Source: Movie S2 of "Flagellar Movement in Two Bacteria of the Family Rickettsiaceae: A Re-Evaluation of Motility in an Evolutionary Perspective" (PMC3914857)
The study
The authors describe bacteria of the family Rickettsiaceae that live inside freshwater ciliates, using live observation, electron and atomic force microscopy, 16S rRNA gene sequencing and fluorescence in situ hybridisation. They compare the symbionts' shape, location in the host and behaviour between several host populations.

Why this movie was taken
It is part of the live observations of symbionts in Paramecium multimicronucleatum, population PS23, from a freshwater pond near the Serchio River, Italy. It shows the macronucleus (the large nucleus) of a ciliate cell that is being crushed. The symbionts are short rods, up to 2.6 µm long and 1.3 µm wide. Live observations were made by differential interference contrast microscopy; no fluorescent marker is mentioned, so colour carries no label information. Single panel, no printed labels. Frame interval, playback speed, total real time and scale are not stated.

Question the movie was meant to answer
How do the bacteria inside the macronucleus behave in a living preparation; do they change position or not, and if so, where and in what manner?

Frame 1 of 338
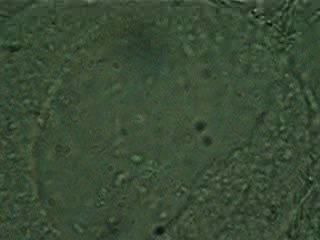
The filmed system is a bacterium living inside the nucleus of another cell. The Paramecium macronucleus is highly polyploid and supplies nearly all the transcripts for the cell's daily life. It divides without a conventional mitotic spindle, so bacteria lodged inside can be passed to both daughters. Rickettsiaceae depend on host cells for metabolites, and a nucleus offers nucleotides and probably some shelter from digestion in the cytoplasm. Some relatives push through host cells on actin tails. In another strain of this Paramecium species, macronuclear Rickettsiaceae carry flagella and were seen moving (PMC7183750). Whether the bacteria here move under their own power is what the movie tests.

Here the flattened macronucleus fills much of the view as a smooth, finely textured body, bounded by a partly visible envelope and pressed against coarsely granular cytoplasm. The fibrous structure outside that cytoplasm is probably the ciliated cell margin. Small rod-like and oval bodies lie scattered in and over the nucleoplasm, some clustered, and their size relative to the nucleus makes them candidate symbionts. The rounder, denser spots could be bacteria seen end-on, nucleoli, overlying granules or dirt in the optics.

The envelope still appears continuous along much of its length, although compression is already distorting the cell. One frame cannot show motility; later frames must separate independent paths from Brownian jitter and flow caused by crushing.

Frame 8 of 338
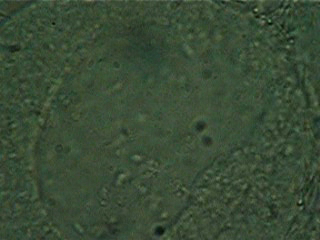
Several symbionts are already moving through the macronucleus, faintly but along steady lines. One rod slides from the nuclear end farthest from the central cluster toward the interior. Two others travel near the cluster on different headings, one of them toward a dark compact body there and one past it. Each covers about one body length in these few frames. Their different directions fit poorly with one common flow, and steady displacement is not what Brownian jitter gives, so self-propulsion is the likely explanation, although the paths are still short.

Other bodies do not take part. The larger rods and the central cluster stay put, and so do the paired dense spots, which could be immobile inclusions or dirt in the optics.

The crushed Paramecium itself still seems to be alive and using energy. Along the cell margin, fine filaments reorient from one frame to the next while the cytoplasm beside them stays nearly in place, which fits cilia being bent by dynein motors. The nuclear envelope keeps its outline, and neither bulk flow nor rupture is evident.

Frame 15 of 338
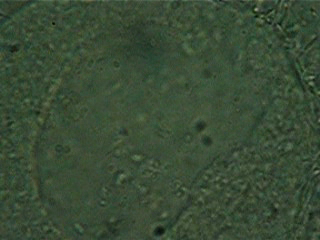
The moving symbionts keep their headings, which strengthens the case that they swim. The rod coming from the far end of the nucleus advances about one more body length toward the interior. Near the central cluster, one rod approaches the dark compact body while another leaves it toward the cluster. A fourth, faster rod sets off obliquely beside the envelope opposite the cilia. Four bodies on different courses at once cannot all be carried by one current from the crushing.

The bright rods and the central cluster keep their positions, as though confined by dense chromatin, stuck to one another or simply inactive. They also show that the nucleoplasm as a whole is not drifting. The paired rings near the opposite envelope and the paired dense spots do not change place.

Along the margin nearest the nucleus, ciliary shafts swing from nearly parallel with the cell edge to a more splayed arrangement. Bending by axonemal dynein probably drives this, so the host probably still has ATP, although fluid squeezed past the cell could also push cilia aside.

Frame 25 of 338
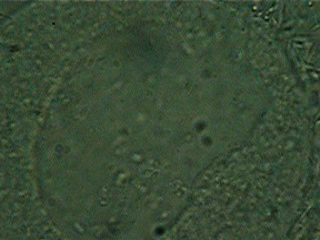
The symbionts continue to travel independently. The rod from the far end of the nucleus runs almost straight toward the cluster side, covering between one and two body lengths. The rod that passed the dark compact body now heads along the edge of the central cluster, and the one beside the opposite envelope curves into the nucleoplasm. Late in the interval another begins to slide along the inside of the ciliated-side boundary. Their courses differ while the bright rods and the cluster hold still, so the movement belongs to individual bacteria and not to the nucleoplasm around them.

The cilia of the crushed Paramecium keep bending, and their movement looks more like beating than passive drift. Shafts fan out along the cell margin, then curve along their length, then cross one another at new angles. Fluid draining steadily one way should comb them in a single direction, so repeated bending and re-crossing favours axonemal dynein, probably uncoordinated because compression crowds the cilia. Local eddies remain possible. The beating outside does not visibly stir the stationary nuclear contents.

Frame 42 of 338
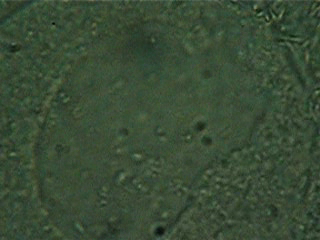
Bacteria in the macronucleus are clearly travelling, and one crosses a good part of it. The rod from the far end of the nucleus advances more than two body lengths, slowing as a second faint rod slides in from the side; the two lie almost touching by the end. On the opposite side of the nucleus a fainter bacterium runs much faster, about five body lengths in a nearly straight line roughly parallel to the envelope. Another moves inward from the ciliated side. Such different speeds and headings at one moment are hard to explain by flow and point to self-propulsion.

The central cluster keeps its layout. Near the end, many cluster members, weak rings and cytoplasmic granules change contrast together, and a small dark body toward the cilia disappears. That simultaneous change is a focus step, so those appearances and losses are not movements.

The envelope remains in place, with no sign of rupture. The marginal shafts keep changing angle, consistent with continued ciliary bending. The paired dense spots and the third one toward the cilia stay fixed, and remain doubtful as bacteria.

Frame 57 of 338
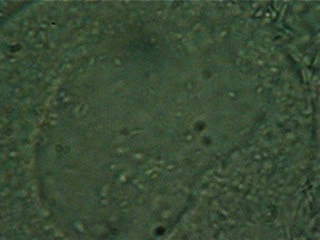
Two symbionts that met now part in opposite directions, which no single current could do. The rod that came from the far end of the nucleus turns through about a right angle and runs two body lengths away from the paired dense spots, ending beside a darker, unmoving body. It lies along its line of travel throughout. Its neighbour leaves the same spot toward the granular cytoplasm, also covering about two lengths before it becomes hard to follow. Whether they touched or only passed at different depths is not visible.

Elsewhere the fast bacterium in the nuclear half opposite the cilia carries on, and another passes behind the stacked rings. Self-propulsion is the best explanation. Flagella are plausible, since symbionts of this kind carry them in another strain (PMC7183750), but no flagellum or actin tail is resolved here.

The bright rods just below the turning rod's path hold position. A second body that brightens in the nuclear region toward the cilia barely moves; focus change probably explains it. The marginal cilia keep bending.

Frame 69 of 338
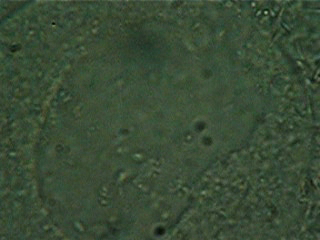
The travelling bacterium reaches the darker body and disappears against it. The gap between them closes early in the interval, the two briefly look like one elongated dark body, and then the darker one is left looking as it did before. That fits the rod passing above or below it, or leaving the focal plane there, better than a lasting contact.

It is not the only mover. Far from the central cluster, a faint rod keeps a steady course for about two body lengths toward the ciliated side. Motility therefore continues, although fewer bacteria can be followed in this interval.

Other bacteria remain in place. In the central cluster some members fade, while the stacked rings beside it sharpen. The bright body toward the cilia dims without moving away. The nearby envelope and cytoplasm sharpen at the same time, so a change of focus explains much of this. The envelope shows no break, and the marginal cilia keep changing angle.

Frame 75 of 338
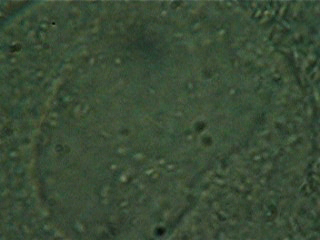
A rod emerges on the far side of the darker body, on about the same line and heading as the bacterium that vanished there. It is probably the same symbiont continuing toward the envelope opposite the cilia, although the track is interrupted where the two overlap. It lies along its path and is already moving away by the end.

The macronucleus also shows bacteria lying at another depth, so the symbionts are spread through its thickness as well as across it. Around mid-interval, bright compact bodies appear almost together near the central cluster and in the nucleoplasm toward the cilia, while the stacked rings fade and the cilia and cytoplasmic granules blur. Such a simultaneous change points to a focal shift rather than many bacteria moving at once. The new body toward the cilia then barely moves. Loss of sharp shafts likewise says nothing about whether the cilia are still beating.

The paired dense spots, the third spot, the paired rings near the far envelope and the darker body keep nearly the same place and look through this shift. They are probably dirt in the optics.

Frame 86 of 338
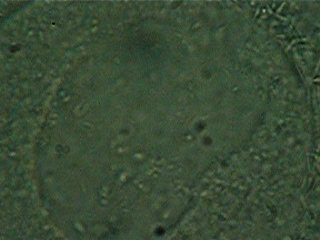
The rod beyond the darker body keeps moving through the blur, about one and a half body lengths toward the envelope opposite the cilia, with its long axis along its path. Another bacterium creeps along the lower nuclear boundary near the granular cytoplasm. Movement that persists through a change of focus is displacement and not an optical effect.

Most of the bright bodies nevertheless keep their places, and this interval tests that well. The focal plane stays blurred at first, then returns to a level where cilia, cytoplasmic granules and symbionts sharpen together. The body in the nucleoplasm toward the cilia stays close to where it was. The stacked rings beside the central cluster also return in place, and the cluster keeps its overall layout. Their earlier fading was therefore loss of focus, not swimming. They are probably held by dense chromatin, or are simply not motile now.

Near the far envelope, two bright bodies resolve into rods lying side by side and do not travel. The cilia reappear crossed and splayed, but their beating could not be followed through the blur. The nuclear envelope shows no rupture.

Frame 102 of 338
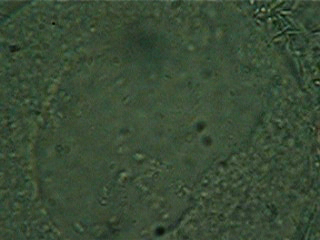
Several symbionts now swim at once through a macronucleus whose other bacteria stay still. One leaves the edge of the central cluster and runs about four body lengths toward the nuclear interior, ending as a darker-edged rod between the cluster and the side-by-side rods near the opposite envelope. Another starts beside the paired dense spots and moves off in a similar direction. Along the lower boundary, one or two bacteria follow the curve of the nucleus for about three lengths, while a compact body inside the ciliated-side boundary shifts the other way. Rods bending along the edge and others crossing the middle at the same moment do not fit a single flow.

The stacked rings, the central cluster and the short rod near the envelope beyond them stay in place, with only contrast and small details changing. They may be confined by chromatin or neighbours, or be inactive.

At the cell margin, a long straight shaft disappears and a curved one shows later, while neighbouring shafts change angle, consistent with continued ciliary bending. The nuclear outline shows no rupture or bulk outflow.

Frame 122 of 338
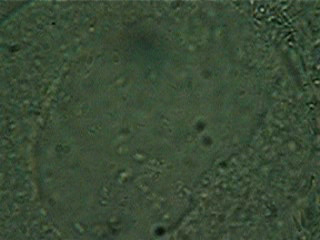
Swimming symbionts are now easy to find in the macronucleus, and their paths curve. The rod that left the central cluster arches across the interior and bends back toward the cluster side, travelling about five body lengths with its long axis following the curve. A second rod runs between three and five lengths from the paired dense spots toward the ciliated side. A third follows the envelope on the opposite side for about three lengths, and two others, one behind the other, slide along the boundary with the granular cytoplasm late in the interval. Smooth turns by separate rods, at about one body length every five frames, favour self-propulsion over Brownian wandering and over flow from crushing.

The compact dark body in the nucleoplasm toward the cilia shifts only about one length, first toward the paired dense spots' level and then toward the ciliated margin. On its own that would be weak evidence for motility.

The envelope and the central cluster stay in place. The stacked rings soften late, so focus contributes to some fading. The marginal cilia continue to rearrange.

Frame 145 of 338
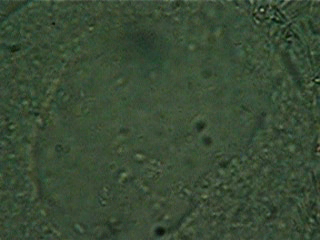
The nucleoplasm carries a steady traffic of swimming bacteria. The rod on the curved course passes the central cluster and fades toward the granular cytoplasm, and soon another follows nearly the same corridor. Across the nuclear half opposite the cilia, a thin rod swims about four body lengths inward. Two bacteria keep sliding in file along the inside of the cytoplasmic boundary toward the ciliated side, as if the envelope guides them. Reuse of the same routes could mean channels of looser chromatin, or simply that rods deflected by the envelope follow its curve.

A slender bacterium also becomes visible just inside the envelope on the ciliated side. It edges inward by less than one length, which drift or tilting could explain as well as swimming.

The central cluster and stacked rings keep their layout, so the swimmers move past a stationary population and the nucleoplasm as a whole is not stirred.

At the margin, long shafts splay and cross anew, consistent with cilia still bending. The nucleus shows no rupture.

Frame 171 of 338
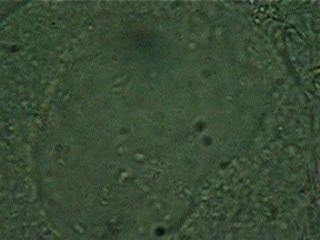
One symbiont makes a tight turn in full view. It swims toward the two side-by-side rods near the envelope opposite the cilia, swings around beside them, and heads back into the nuclear interior, about four to five body lengths in all with its long axis turning with its course. A bacterium that reverses so sharply beside bodies that do not move is steering itself or being deflected, and is not adrift in a current. A second, faster swimmer passes along the cytoplasmic side of the central cluster and down toward the nuclear edge, covering six or more body lengths, and others follow the envelope.

The slender rod near the ciliated-side envelope holds its place briefly, then fades without advancing, so tilting or defocus is the better reading there. Later, two small bright bodies emerge in the nucleoplasm on that side and move little. The central cluster and stacked rings keep their layout.

At the cell margin, shafts regroup into curved and crossing arrangements, consistent with continued ciliary bending. The nuclear outline persists, with no visible rupture or outflow.

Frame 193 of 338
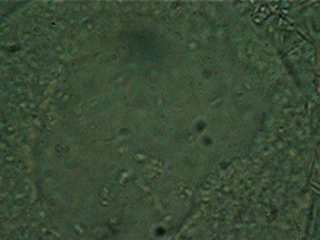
Another symbiont starts a run, one of the two small bright bodies toward the cilia. It moves steadily away from the ciliated side into the nuclear interior by more than one body length, turning from a compact spot into a rod lying along its path. Its bright neighbour creeps a smaller distance the opposite way. It is the slowest of several swimmers: the rod that had turned near the opposite envelope now passes a stationary bright body and turns off toward the nuclear end away from the cluster, a second crosses that end for about five lengths, and others follow the envelope opposite the cilia.

The central cluster, stacked rings and nearby envelope hold still. Separate rods with different speeds and headings beside unmoving neighbours fit self-propulsion, probably by flagella as in another strain (PMC7183750), although none is resolved here.

At the margin, one ciliary shaft shifts steadily along the cell edge, consistent with slow bending, although drag could also carry it.

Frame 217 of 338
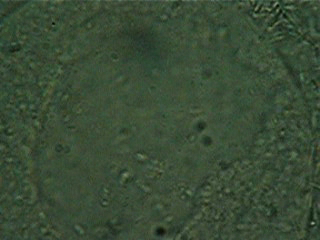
The rod moving inward from the ciliated side keeps going for about two more body lengths, its long axis aligned with its path. It stays easy to see because it remains near focus, but it is one mover among many. A second rod passes close to the paired dense spots and curves down beside the central cluster, several times faster. Near the envelope opposite the cilia, several thin rods move inward on diverging courses while others follow the envelope. Motility is therefore widespread, and the bacteria share no common direction.

One bright rod moves from the interior toward the ciliated side until its path overlies the visible envelope line and granular cytoplasm, where it is lost. It could be swimming in a part of the nucleus that overlaps the cytoplasm at another depth, so this does not show a crossing of the envelope.

The central cluster and stacked rings stay in place. One cluster member becomes rounder and ring-like, probably by tilting end-on. The marginal cilia regroup into a more parallel array, consistent with continued bending.

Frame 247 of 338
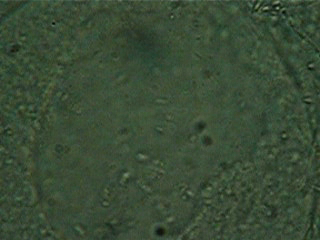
The well-focused rod travels deeper into the macronucleus, about three more body lengths in nearly equal steps, keeping its long axis close to its path. By the end two more rods lie close to its line. One of them runs nearly parallel to it at about three times the speed, which shows that swimming rate differs between bacteria sharing one patch of nucleoplasm. Around them, other symbionts cross the nuclear end away from the cluster, move inward from the opposite envelope, and follow the lower nuclear boundary. A single narrow current could not carry all of these, so self-propulsion is the best reading, although no propulsive structure is resolved.

The central cluster and stacked rings stay in place.

At the margin, a slender bright shaft slides steadily along the cell edge before becoming indistinct. An anchored cilium would not travel so far lengthwise, so this shaft may be loose, perhaps a detached cilium or extruded trichocyst, carried by external fluid.

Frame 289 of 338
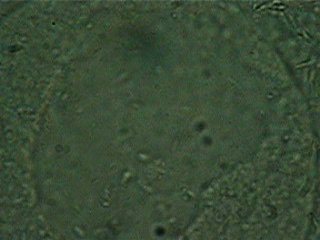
Many symbionts swim at once, and some use the same route in opposite directions. The well-focused rod crosses the nucleoplasm above the central cluster for about three more body lengths, then dims before the interval ends. Its faster neighbour overtakes it and carries on toward the opposite envelope. The third rod turns aside and heads down past the cluster, and soon afterwards another comes up almost the same corridor the other way. Two more follow the lower boundary of the nucleus; one curves round the cluster side and one continues along the cytoplasmic boundary toward the cilia. Two-way traffic on one route rules against a steady current there. The envelope seems to guide those that reach it.

The cluster and stacked rings stay in place.

At the margin, a V-shaped pair of shafts moves steadily along the cell edge, slowing late, and a neighbouring shaft group initially moves the same way. A detached shaft is not the only explanation: a bending wave passed between anchored cilia could produce this too, as could fluid drag.

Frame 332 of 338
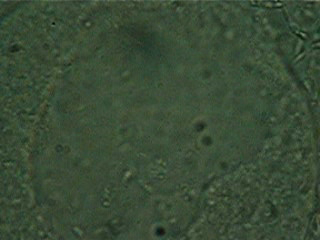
Swimming continues throughout the macronucleus, although the rod that had been followed longest does not reappear as an identifiable individual. Another bacterium crosses the area where it dimmed and runs several body lengths on toward the envelope opposite the cilia, then bends along it. A second moves from beside the paired dense spots to the nuclear end away from the cluster, about ten body lengths with a kink on the way. A third runs toward the ciliated side, and late in the interval one curves along the opposite envelope back toward the interior. The continuing motion fits other strains of this symbiosis, where the bacteria are described as incessantly motile (PMC7721670).

The central cluster and stacked rings stay recognisable. One bright rod at the cluster's edge fades in place over the second half of the interval; it probably tilted or sank. Cytoplasmic texture changes too, so focus contributes.

The nuclear outline shows no rupture. At the margin the V-shaped shafts close together and regroup into a branching, crossed arrangement without travelling far, which fits anchored cilia still bending better than detached shafts, though fluid drag remains possible.

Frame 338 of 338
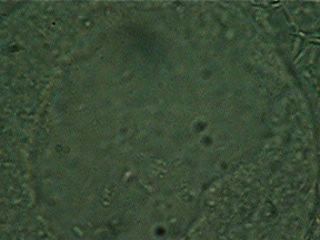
Symbionts are still moving when the movie ends. Near the envelope opposite the cilia, a bacterium keeps its course toward the interior for about one body length, and other faint rods shift by similar distances elsewhere in the nucleus. The central cluster, the stacked rings and the remaining bright rod at the cluster's edge keep their places. At the cell margin, the crossed shafts only shift their angles slightly, consistent with cilia still weakly bending, or with drag. The nuclear outline persists without visible rupture, so the bacteria remain enclosed.

Across the whole movie, two populations share the macronucleus. A few conspicuous bodies hold position, probably confined by chromatin or simply inactive, while many fainter rods swim past them along smooth straight or curved paths, often beside the envelope. Their headings differ from one another and can be opposed, so flow from crushing is a poor explanation, and their persistence is far from Brownian. Flagella are a plausible motor, but none is resolved here.

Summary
The macronucleus of a crushed *Paramecium* houses many swimming bacteria among a smaller set of conspicuous bodies that stay put. From the first frames to the last, several symbionts can be followed at once, usually about four to ten, and fainter ones are probably missed. They move lengthwise along smooth straight or curved paths, typically one body length every five or six frames; the fastest need about three frames. One rod enters from the far end of the nucleus, meets another and turns through a right angle (frames 1–60). Another makes a tight turn beside two stationary rods (144–171). The easiest to see crosses from the ciliated side (164–277), about ten body lengths, and is one of the slowest. The central cluster and stacked rings keep their layout throughout.

The nucleus itself changes slowly. The cluster shifts about half a body length toward the cilia over the whole movie, and cytoplasm on both sides creeps outward by up to about one length, consistent with gradual flattening. No rupture is visible. The paired dense spots and paired rings never move and are probably dirt in the optics. Marginal cilia keep rearranging. Real time and absolute speed are unknown.

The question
Answered for behaviour: many bacteria inside the macronucleus change position, by swimming. They cross the interior and also follow the inside of the envelope, over distances from a few to more than ten body lengths. Neighbours often travel at different speeds and on crossing or opposite headings, while the cluster beside them stays still. Slow outward flattening is far slower than the swimmers, so crushing flow does not explain them, and their steady courses are not Brownian. Some visible bodies do not move; whether all are bacteria is not certain. The motor is not resolved. In another strain of the same host species the macronuclear symbionts carry flagella, and short active movements were seen in intact cells (PMC7183750). One rod's path overlies the envelope line, but no crossing of the envelope is shown.

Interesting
1. Swimmers and stationary bodies coexist. Those that stay could be trapped by chromatin, dividing, inactive or damaged by compression. The difference is clear; its cause is a guess. Long recordings of uncrushed cells, followed by FISH and electron microscopy of the same nuclei, would test it. Flagella alone do not guarantee movement: the related *Lyticum* has many yet cannot move inside its hosts' cytoplasm (PMC3837311).

2. Many paths follow the envelope, and some interior corridors are used more than once, even in opposite directions. The envelope may deflect and guide rods, and looser chromatin may offer channels. Edge-following is well supported; channels are a guess. Imaging cells with labelled DNA, with and without inhibitors of flagellar motors or host actin, would separate routes and motors.

3. The stacked rings and central cluster persist as groups while swimmers pass. They could be microcolonies held together after division, or bacteria sharing a chromatin pocket. Persistence is well supported, but no division is seen. Time-lapse imaging across the host cell cycle, plus FISH on serial optical sections, would test this.

